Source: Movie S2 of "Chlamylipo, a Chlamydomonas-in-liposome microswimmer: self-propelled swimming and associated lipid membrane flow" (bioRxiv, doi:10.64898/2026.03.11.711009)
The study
The authors enclose living Chlamydomonas cells inside giant lipid vesicles by a water-in-oil emulsion transfer method, and ask how the cell inside affects the vesicle, its membrane and the fluid on both sides, and whether light influences its movement.

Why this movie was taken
Most of these liposomes hold a single cell; this one holds two. The strain is not stated for this movie (wild-type strains cc124 and cc125 were used in the study). The single greyscale panel appears to be phase contrast with a 40x objective. In phase contrast, the paper describes liposomes as grey, with the chloroplasts of the cell body visible inside. No fluorescent marker is apparent. There are 300 frames, played at real-time speed; the frame interval is not stated for this movie and no clock is printed. Scale bar 10 µm.

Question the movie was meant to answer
How do two cells enclosed in the same liposome move relative to each other, and what does the liposome do over time?

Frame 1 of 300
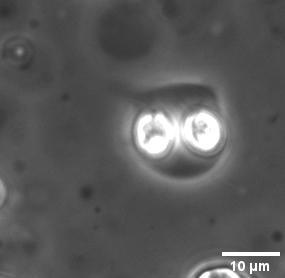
Two living Chlamydomonas cells share one lipid vesicle here, each about 7 µm across in a compartment roughly 16 µm wide. A Chlamydomonas cell normally swims by beating two anterior flagella, about 10 µm long, in a breaststroke at some 50 Hz. Dynein motors slide the axonemal microtubules to bend them. Inside a liposome, those strokes can only push on the enclosed fluid, the other cell and the membrane. A lipid bilayer bends easily but resists stretching, so it deforms visibly only if the vesicle has spare area. The experiment asks whether two such motors move together or against each other, and what reaches the vesicle.

The cells now lie side by side, nearly touching, and fill most of the vesicle's width. The left cell's cup-shaped chloroplast has a notch facing the flattened side of the vesicle, which probably marks its anterior, flagellar end; the right cell's orientation is less clear. The membrane is rounded behind the cells but flattened ahead of them, with a corner beside the right cell and a tapering extension beyond the left. It therefore has slack, and flagella are probably pushing it outward, though none is resolved. A single frame cannot show whether the cells are moving or whether the extension was there already.

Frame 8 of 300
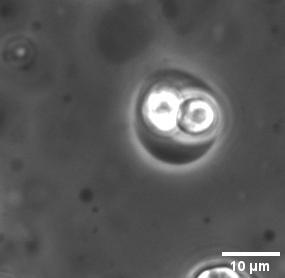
The two cells move separately inside the vesicle, while the membrane responds to brief pushes and recovers. The right cell first advances toward the formerly flattened side while its neighbour lags. It then rolls and shifts in depth, its outline turning dark-rimmed with defocus, and ends with a pale region beside its ring-like chloroplast facing the other cell. The left cell keeps its notch forward until it too advances and turns at the end. The cells now overlap in projection, so they probably lie at different heights.

The tapering extension and corner disappear by frame 3, the vesicle rounds up, then the same side flattens and rises into a sharp peak at frame 7, which is gone one frame later. Such fast reversal suggests unresolved flagella pushing slack membrane, with tension and bending elasticity restoring it. The rear stays smooth, and the vesicle shifts about 2 µm toward the deforming side, mostly before frame 5. Flagellar propulsion could explain this, but so short a drift does not prove it.

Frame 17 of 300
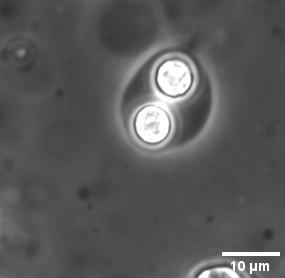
The two cells now swing around each other, so their motions are coupled even though each also turns on its own. The formerly left cell moves to the peaked side of the vesicle while its partner passes to the rear. The pair rotates by about 110°, mostly before frame 14, then nearly stalls. Offset flagellar thrusts could drive this, or one cell could swim and displace the other through fluid and contact. The cells end up farther apart in projection and similarly focused, which supports the earlier height difference; the lower cell's changing chloroplast profile suggests that it also rolls or tilts.

The membrane is pushed out at several sites. At frame 12 two corners square off one flank, and a thin dark line joins the leading cell to a point ahead of it. The corners fade while the point broadens, then sharpens at frame 16 into a spike ending about 8 µm beyond the cell; by frame 17 only a faint taper remains. That is within flagellar length, so line and spike probably show a flagellum pushing out a membrane sleeve, and the paired corners may be the partner's two flagella. The vesicle shifts about 3 µm the same way, consistent with propulsion.

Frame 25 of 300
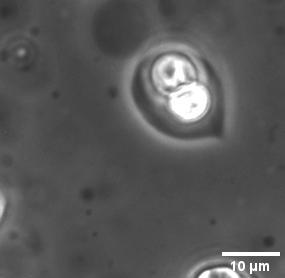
The two cells' coupled swing now reverses: after barely moving until frame 18, the rear cell crosses back beneath its partner, turning the pair by about 50° in the opposite sense, fastest after frame 22. The motors are therefore not driving one steady orbit; the balance of flagellar thrust, contact and wall forces probably shifts as each cell reorients. The rear cell shows a notch facing its partner at frames 20–22, then loses that profile as it moves, so it probably rolls or turns. The cell centres end up closer than one cell diameter and the partner is defocused, so the cells again probably lie at different heights.

The old peak and faint outer taper fade. A blunt bulge on the flank at frame 22 gives way to a sharp corner beyond the moving cell by frame 24, probably another unresolved flagellar push on slack membrane, though either cell could be pushing. The vesicle shifts about 2 µm, roughly across this corner's direction, so a membrane point does not reliably predict travel.

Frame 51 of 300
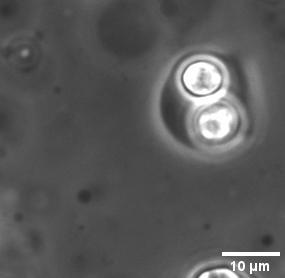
The two cells now turn as a pair, reversing once more into the sense of their first swing. After little rotation until frame 29, they circle through about 195° at a fairly even pace and exchange places by frame 51. Their centres separate from about 5.5 to 8.5 µm by frame 34, so they have probably settled at similar heights. Pressed between opposite walls, they may be locked into this shared turn, with oppositely directed thrusts supplying the torque, though one motor could suffice. Changing chloroplast profiles suggest each still rolls. The bright band between them is probably overlapping phase halos, not an attachment.

The frame 25 corner disappears, then membrane points form beside the cell–cell gap at frame 34 and, taller, at frames 39–42. There a thin dark line runs from the gap to the apex, probably a flagellum holding the membrane out. This point blunts by frame 47, and a narrow spike briefly projects beside the lower cell at frame 50. The vesicle drifts steadily by about 5 µm while nearby particles barely move, strengthening the case for propulsion over bulk flow, yet its course does not follow the changing peak directions.

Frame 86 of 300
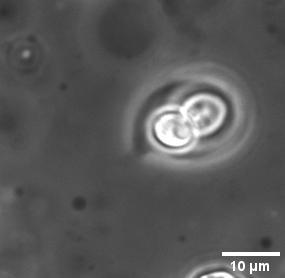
The two cells' shared turn becomes a tumble in three dimensions. The pair turns about 20° further, swings back about 25° by frame 60, then rotates through about 255° in the original sense by frame 86. Through frames 72–80 each cell stays recognizable, the sharp-rimmed one passing over the top while its ring-like partner goes beneath, so the cells exchange places by continued rotation. Their projected spacing falls from about 8.5 to 5.5 µm with unequal focus, returns to about 8.5 µm at frame 80, and shrinks again by frame 86. The similar heights proposed at frame 51 were therefore temporary; the pair axis probably tilts repeatedly. The bright band between them becomes a dark gap at frame 63, supporting overlapping halos rather than attachment.

A narrow membrane spike projects beside the lower cell at frame 53, corners form at frames 68 and 75, one flank turns boxy at frame 83, and a sharp taper stands beside the leading cell at frame 86, all probably from flagellar pushing. The vesicle's net shift is about 4–5 µm, unevenly, while nearby particles move less and in differing directions, favouring propulsion over bulk flow. The last, fastest shift runs toward the taper's side, unlike some earlier peaks.

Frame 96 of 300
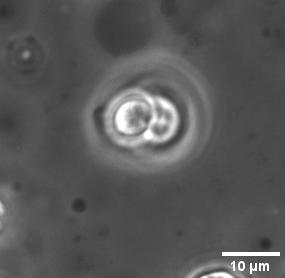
The membrane again yields to a strong push, drawing out a thin spike ahead of the leading cell. The frame 86 taper blunts, then regrows from frame 89 until its tip stands about 8 µm beyond that cell at frames 91–93, much as at frame 16. That is within the usual 10 µm flagellar length, so a flagellum probably extends and supports a membrane sleeve, though it cannot be told apart from the spike's dark core. By frame 94 the spike has collapsed to a blunt bulge, leaving a small corner at frame 96, as expected if membrane tension retracts it once the push stops.

The vesicle travels about 7 µm toward the spike's side at a nearly steady pace while nearby particles hardly move, strongly favouring propulsion. It keeps going after the collapse, so a long spike is not needed for travel. The pair turns about 65° by frame 94, then swings back about 25° as its spacing shrinks, probably tilting again. The same cell leads throughout, suggesting it drives the vesicle while its partner is carried.

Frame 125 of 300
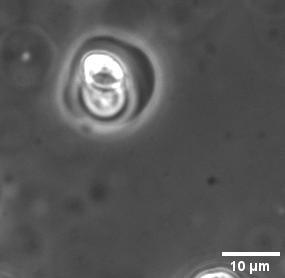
The two cells turn over and exchange places, so whatever thrust they supply is repeatedly redirected. The pair first swings about 45° by frame 101, then reverses and rotates through about 300° in one sense by frame 125. The cell with the smaller profile passes from one side, beneath its partner, to the other, while the two overlap strongly at frames 107–110, so the axis tips steeply during the swap. Spacing widens to about 8.5 µm at frame 120, with both cells evenly focused, then halves as they overlap again.

The vesicle travels about 8 µm, fastest before frame 106, and its course bends while nearby particles barely shift, supporting propulsion. After the swap the other cell lies in front as the vesicle moves on, which weakens frame 96's single-driver idea.

A taper grows again ahead of the leading cell at frames 98–101, sweeps along the flank and is gone by frame 104; a broad point forms beside the cell–cell gap at frames 112–114. Both fit shifting flagellar pushes. The membrane keeps a corner and a wide fluid crescent on one flank, confirming slack; its sudden sharpness at frame 125 is mostly refocusing, since particles change focus too.

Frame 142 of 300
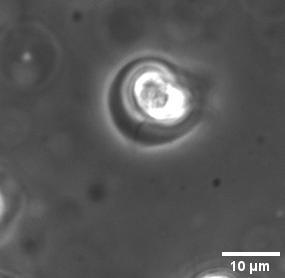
The two cells keep tilting, but the vesicle now travels best while they lie side by side. They overlap strongly at frame 128, spread to about 8 µm apart at frames 133–136 with sharper outlines, then overlap again by frame 142, so the pair axis probably flattens and tips once more. Identity is uncertain through the first overlap. From frame 131 to 139 the pair hardly turns, then swings about 40°.

The membrane draws into a sharp peak at frame 128, gone by frame 131, yet the vesicle moves only about 1 µm then. It covers about 7 µm afterwards, largely across the pair axis and mostly without a spike, while nearby particles hardly move. A membrane push is therefore not what carries it; both cells may be thrusting the same way, though one could suffice. At frame 142 a broad, defocused protrusion forms ahead of the leading cell, and a thin dark line crosses the rear fluid crescent, possibly a flagellum or a membrane fold.

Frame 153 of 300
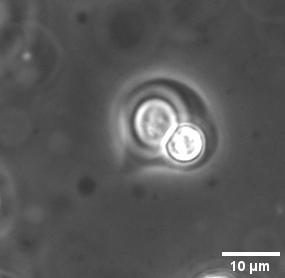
The two cells stop swinging and hold a tilted arrangement while the vesicle keeps travelling. Their overlap opens from frame 142 to 147 and then stays near 6 µm. From frame 144 the pair axis turns barely 5°, yet one cell has a crisp edge and the other broad defocus rings. They probably remain at different heights, with the axis tipped rather than flat. The sharper cell's chloroplast profile changes and its notch is lost after frame 144, so it probably rolls in place.

The membrane is pushed at shifting sites. The broad protrusion vanishes by frame 144, a corner forms beside the sharper cell, then a point forms near the other cell at frame 146. This blunts, and a defocused taper appears there by frame 153. With the pair nearly fixed, sweeping flagella or cell rolling probably moves these pushes.

The vesicle shifts about 5 µm, obliquely to the pair axis and not toward frame 142's protrusion. Nearby particles move 1–2 µm or less, mostly in other directions, favouring propulsion. A flat side-by-side arrangement is therefore not required for travel.

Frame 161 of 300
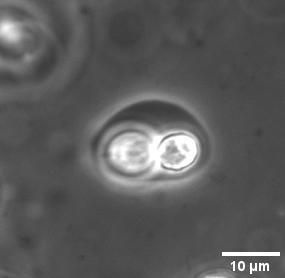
The two cells break out of their held arrangement and settle side by side, and the slack vesicle reshapes around them. The softer-focused cell swings around its partner, turning the pair by about 35°, mostly between frames 154 and 156. Rotation then nearly stops while the spacing widens from about 6.5 to 8 µm. The tilted axis is therefore probably flattening, though unequal focus suggests some tilt remains. The vesicle lengthens from about 16 to 20 µm along the pair and narrows across it, leaving a wide fluid crescent on one flank.

The old taper disappears by frame 156. A small loop beside the softer cell at frames 157–158 gives way to a corner beyond its outer end, consistent with shifting flagellar pushes, though the loop could be a membrane fold.

The pair and vesicle move about 4 µm. One particle ahead travels about 5 µm, largely across their course, while distant particles move much less. The vesicle or its flagella-driven flow probably displaced it, although the defocused body arriving nearby could contribute.

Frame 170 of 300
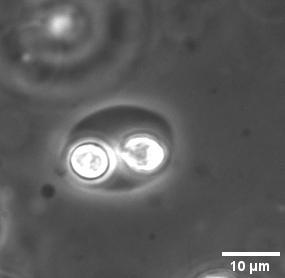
The leading cell, or the flagella beyond it, drives out another long membrane spike, this time along the pair's axis and in the direction of travel. A corner at its outer side at frame 164 grows until the tip stands about 8–9 µm beyond that cell at frames 166–167, and is a short stub by frame 169. This repeats frame 92 in length and again fits a membrane-sleeved flagellum, which could not reach much farther than this. A dark bead about 2 µm wide sharpens just beyond the stub, but it was already there as a blurred spot at the start of the interval, so it is a separate particle coming into focus rather than pinched-off membrane.

The pair axis turns less than 10°, while its spacing grows to about 9.5 µm and the leading cell comes into sharp focus, so the axis is probably flattening. The trailing cell's chloroplast notch ends up facing its partner, suggesting it also swims forward. Both cells may thus push the same way.

The vesicle advances about 6 µm. Several particles drift 2–4 µm similarly but others stay put, so local flow may contribute alongside propulsion.

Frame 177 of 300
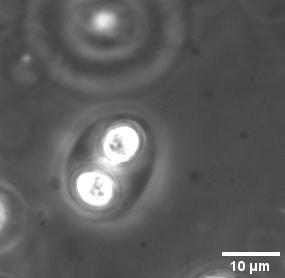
The two cells now turn rather than travel, rotating within the focal plane as a nearly fixed pair. Their axis swings about 50° at a fairly even pace while their spacing stays near 9 µm, and both end with similar focus, supporting a flat axis. The formerly trailing cell's notch stays pointed in nearly the same direction until frame 173 instead of following the turning pair, then fades as the cell probably rolls. If it marks the anterior, that cell's thrust became increasingly sideways to the axis, supplying torque.

The slack vesicle keeps its long axis along the pair, so the cells set its shape. Its single wide fluid crescent becomes two flank spaces as the pair centres. A corner forms beside the cell–cell gap at frame 175 and blunts by frame 177; a thin line running to it from the gap is probably a flagellum, though a fold is possible.

The vesicle moves only about 3 µm, while several particles drift 1–2 µm similarly, so flow probably contributes. The dark particle nears the membrane and blurs after frame 172, probably drifting out of focus.

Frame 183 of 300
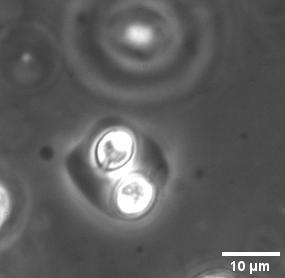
The two cells now probably push in opposite directions, so they spin rather than travel. The pair turns about 55°, slowly until frame 179 and then about 10–12° per frame, while spacing stays near 8.5–9 µm, so the axis remains flat. The lower cell sweeps about 7 µm beneath its partner, yet the vesicle shifts only about 1 µm.

A sharp membrane corner forms beside the lower cell at frame 179, on the side it then moves toward. As it blunts, a peak grows on the opposite flank at frames 182–183, where the upper cell's chloroplast notch increasingly points. If that notch marks its flagella, the two thrusts form a couple. Faint streaks beside the lower cell may be flagella, unconfirmed. These pushes widen the vesicle until it is no longer elongated along the pair, so the cell bodies alone do not set its shape.

The dark bead refocuses and drifts about 5 µm past the flank, apparently unattached; local flow probably carries it.

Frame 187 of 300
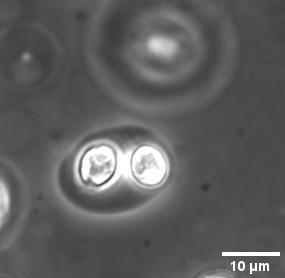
The two cells keep spinning about each other, probably still driven by opposed thrusts. The pair turns about another 65° in the same sense, at 16–19° per frame until frame 185 and a little slower afterwards. Spacing stays near 8–9 µm, and the vesicle shifts less than 1 µm, as expected if the thrusts cancel as translation but add as torque.

At frame 184 membrane corners stand on opposite flanks, one beyond each cell, which supports this couple. The upper-left cell's rim notch faces the taller one, and faint streaks beyond the notch may be flagella. The notch turns only slightly while the pair swings, so this cell orbits without turning rigidly with it; its putative thrust stays largely sideways to the axis.

Both corners relax by frame 186, leaving a smooth ellipse about 19 µm long along the pair. Spin continues without visible points, so tall deformations are not needed for torque. The dark bead and a particle across the vesicle drift in roughly opposite directions, perhaps in circulating external flow.

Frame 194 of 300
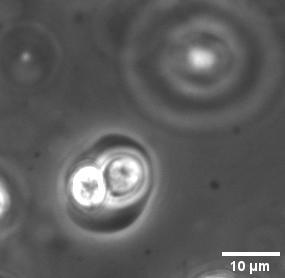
The cells' fast spin dies out and the pair tips out of the focal plane, while the vesicle begins to travel again. Their axis turns only about 25° further in the same sense and stops by frame 192. Spacing holds near 9 µm until frame 191, then falls to about 6.5 µm as one cell defocuses, so the axis is probably tilting.

Two membrane points return at frames 189–190, a long taper beyond the notched cell and a sharp corner on the opposite flank. By frame 190 both stand on the notched cell's side, joined by a nearly straight stretch of membrane, so they may be that cell's own two flagella rather than opposed thrusts from both cells. Rotation is slow meanwhile, so such points do not predict torque. They blunt by frame 191, and the vesicle shortens along the pair from about 19 to 15 µm as the tilting pair occupies less of that length.

The vesicle then shifts about 2–3 µm, mainly the way the notch faces, suggesting a less balanced thrust. A particle beside it moves about 7 µm roughly the opposite way. Backward flow from a swimmer could explain this, but the particle was already moving before the vesicle travelled, and it runs against the pair's spin, weakening the simple circulating-flow idea.

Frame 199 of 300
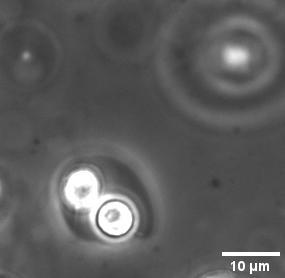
The two cells' coupling loosens here: the defocused cell swings about 7–8 µm around its partner, which moves little more than 1 µm. The pair turns about 60°, opposite to the spin before frame 194, fastest between frames 195 and 196 and nearly stopped by frame 198. Spacing dips to about 5 µm, then widens to nearly 8 µm as the swinging cell sharpens, so it probably passes obliquely over or under its partner before the axis flattens. Its changing chloroplast profile suggests it rolls too. Its own thrust is the likeliest driver, though fluid pushed by its partner could contribute.

The slack membrane flattens ahead of this cell, with corners on both sides at frames 197–198. One then rounds off while the other persists beside a faint bright fleck, either a flagellum or a fold.

The vesicle shifts about 2–3 µm the same way. A nearby particle moves about 2 µm roughly oppositely and a distant one stays put, favouring propulsion with return flow over bulk drift.

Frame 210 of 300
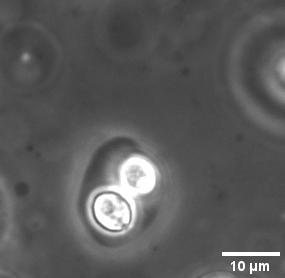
The two cells return to a coupled turn, with a clearer sign of what one of them contributes. The pair swings about 95° in one sense, speeding up from about 5° to 15° per frame. Focus passes from one cell to the other by frame 205, so the axis probably tips through the focal plane. The newly sharp cell changes from round to ovoid as its notched end appears, suggesting it rolls from end-on to side-on. It then moves about 4 µm the way its notch faces, while its partner moves about 6 µm, largely oppositely. Opposed swimming could explain this torque. The notch keeps its direction, so this cell again orbits without turning rigidly with the pair.

A flagellum is probably visible here: a thin dark line about 6 µm long crosses the lumen from the sharpening cell to a membrane corner at frame 200, shortens over the next frames, and at frame 206 runs from the notch to a new point. This ties the notch to the flagellar end. The new point is sharpest at frame 208 and gone by 210, while a taper beyond the partner at frame 203 blunts by frame 206. The vesicle itself shifts only 2–3 µm, as expected if the thrusts partly cancel.

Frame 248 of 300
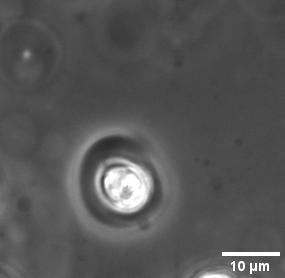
The two cells carry on turning, reverse, and end stacked almost along the viewing axis, with little net travel to show for it. Until frame 231 the pair keeps its previous sense through about 255°. It then overlaps strongly, and the sharper cell slides beneath its partner to the other side by frame 237, a reversal of about 130°. The pair next holds its direction for several frames, its spacing near 8.5 µm at frame 242, before shrinking to 1–2 µm now. Focus differs strongly between the cells at frames 223–231, so the axis is probably tipping repeatedly rather than the cells merging.

The slack membrane becomes boxy at frame 235, then is drawn into two parallel points below the pair at frames 236–239, each with a thin dark core and a straight edge between. They stand about 16 µm apart at first and about 9 µm apart two frames later, as if two flagella, perhaps one cell's pair, were sweeping together. A blunt cone follows beside the cell–cell gap at frame 242, and all are gone by frame 248. The vesicle shortens from about 18 µm along the flat pair to a near-round 14–16 µm, supporting the idea that the pair's orientation helps set its shape.

The pair wanders up to about 5 µm yet ends within about 1 µm of where it began, so changing thrust directions average out.

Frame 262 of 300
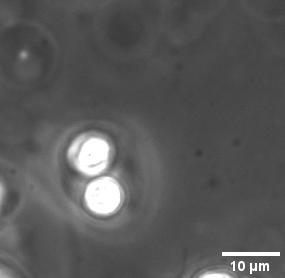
The two cells unstack, then one swings around the other while the partner nearly holds its place. Their projected spacing opens from 1–2 µm to about 8–9 µm by frame 255, so the pair axis has probably tipped back toward flat. The pair then turns about 50° by frame 262, fastest before frame 260. The lower cell moves about 7 µm while its partner shifts only 1–2 µm. This unequal motion resembles frames 194–199, and again suggests that the swinging cell supplies most of the thrust.

The membrane draws into a sharp taper at frames 252–253, its tip about 7 µm beyond the upper cell, which has just moved that way. At frames 250–252 a thin dark line runs from that cell into the taper, so a flagellum probably pushes it out. By frame 257 the membrane has instead peaked on the opposite flank, roughly where the lower cell then heads. Both fade quickly, consistent with slack membrane springing back once a flagellum withdraws.

The pair shifts about 5 µm, but the vesicle only 2–3 µm, leaving a wide fluid space behind the cells. Internal swimming is therefore only partly passed on to the vesicle. Its softened outline at frame 262 probably reflects a depth change.

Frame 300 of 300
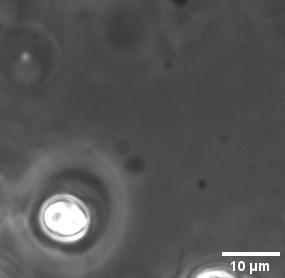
The two cells first spin almost in place, and only then does the vesicle make its longest late run. From frame 264 to 286 the pair turns through about 220° in one sense, opposite to its last swing, while the vesicle goes only a few micrometres. Spacing dips to about 5.5 µm with unequal focus at frame 275, so the axis tilts on the way. The turn then stops with the cells side by side, 8–8.5 µm apart. Between frames 281 and 294 the pair moves about 9 µm, increasingly across its own axis, carrying the vesicle along while a distant vesicle stays put. This again favours propulsion, with torque from opposed thrusts probably giving way to both cells thrusting the same way; one driver could suffice.

The lower cell's notch faces broadly forward at frame 287. Membrane points appear beside the cell–cell gap at frames 265 and 271, then ahead of the lower cell at frame 278, and a square corner at frame 294, consistent with shifting flagellar pushes.

From frame 296 one cell slides over the other until only one profile is clear, so they are stacked; no escaped cell or membrane breach is visible. The vesicle ends rounded, about 14–15 µm wide, so its membrane recovers elastically. No stable partnership emerges: shifting thrusts alternate between travel and turning.

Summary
Two Chlamydomonas cells act as independent motors in one slack lipid vesicle. They push on the enclosed fluid, the neighbouring cell and the membrane, which bends outward and then recovers. Flagella are probably glimpsed as thin dark lines running from a cell to a membrane point (frames 12, 41, 142, 200–206, 251); similar lines leave the immobile cell in the study's paralysed-mutant movie, where cell and membrane stay still. The cells first move separately (frames 1–8), then swing around each other, reversing at least twice by frame 51. Afterwards the pair tumbles and repeatedly tilts out of the focal plane, exchanging places more than once. Long spikes rise and collapse near frames 16, 92, 101, 167 and 252. The vesicle travels most steadily around frames 80–102, 131–142, 155–172 and 281–294. Between frames 177 and 187 the pair spins through about 115° while the vesicle moves only 1–2 µm, and between 264 and 286 through about 220° with little travel, as expected if opposed thrusts cancel as translation but add as torque. The vesicle ends about 22 µm from its start, while a distant vesicle and a neighbouring cell shift far less, so propulsion is favoured over bulk flow. The membrane remains apparently intact.

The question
The cells do not coordinate in any lasting way, and the vesicle does not swim stably. They circle (frames 29–51, 60–86, 177–187, 199–231, 264–286), reverse (17–25, 94–101, 194–199, 231–237), tilt and overlap, or one swings around the other (194–199, 255–262). The pair's midpoint wanders along a path of about 140 µm for a net gain of about 25 µm, and on average its heading is forgotten within about eight frames; the longest nearly straight run is about 14 µm. Stretches with more turning tend to show less travel. The vesicle lengthens along a flat pair (frame 161) and rounds when the cells stack (frames 248, 300). Side-by-side pairs often travel, but a tilted pair also did (frames 144–153). Each cell's share of the thrust stays uncertain, strong overlaps obscure identity at times, and the unstated frame interval prevents speeds. At ordinary video rates, successive frames would fall in different strokes of a roughly 50 Hz beat, so a point's rise and fall need not be one stroke. Without a matched single swimmer, the movie cannot show what the second cell adds.

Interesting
First, membrane spikes do not predict travel. The vesicle kept moving after the frame 92 spike collapsed and moved little during the frame 128 peak. In vesicles holding bacteria, motion was attributed to flagella coupled to membrane tubes, since pushing from within cannot move a vesicle (PMC9407364). Here thrust may pass mainly through internal flow and broader membrane motion. Confidence is moderate; high-speed imaging of labelled flagella and membrane, with beads on both sides, could test it.

Second, a cell can orbit its partner without turning rigidly with it: one chloroplast notch kept nearly the same direction at frames 184–187 and 205–210. This argues against firm adhesion and would let the balance between torque and travel shift continually. Confidence is moderate, both for the motion and for the notch marking the flagellar end, since a dark line leaves it at frame 206. Pairing a swimmer with a paralysed mutant would show whether one motor suffices.

Third, the longest spikes end at a similar distance, about 7–9 µm beyond the cell, as if flagellar length set a limit, and some points come in pairs (frames 12, 190, 236–239), as one cell's two flagella would produce. In the study's high-speed movie of a single cell, membrane points come and go about once per beat. Confidence is moderate; short-flagella mutants and osmotically tensed vesicles would test whether flagellar length and membrane slack limit them.

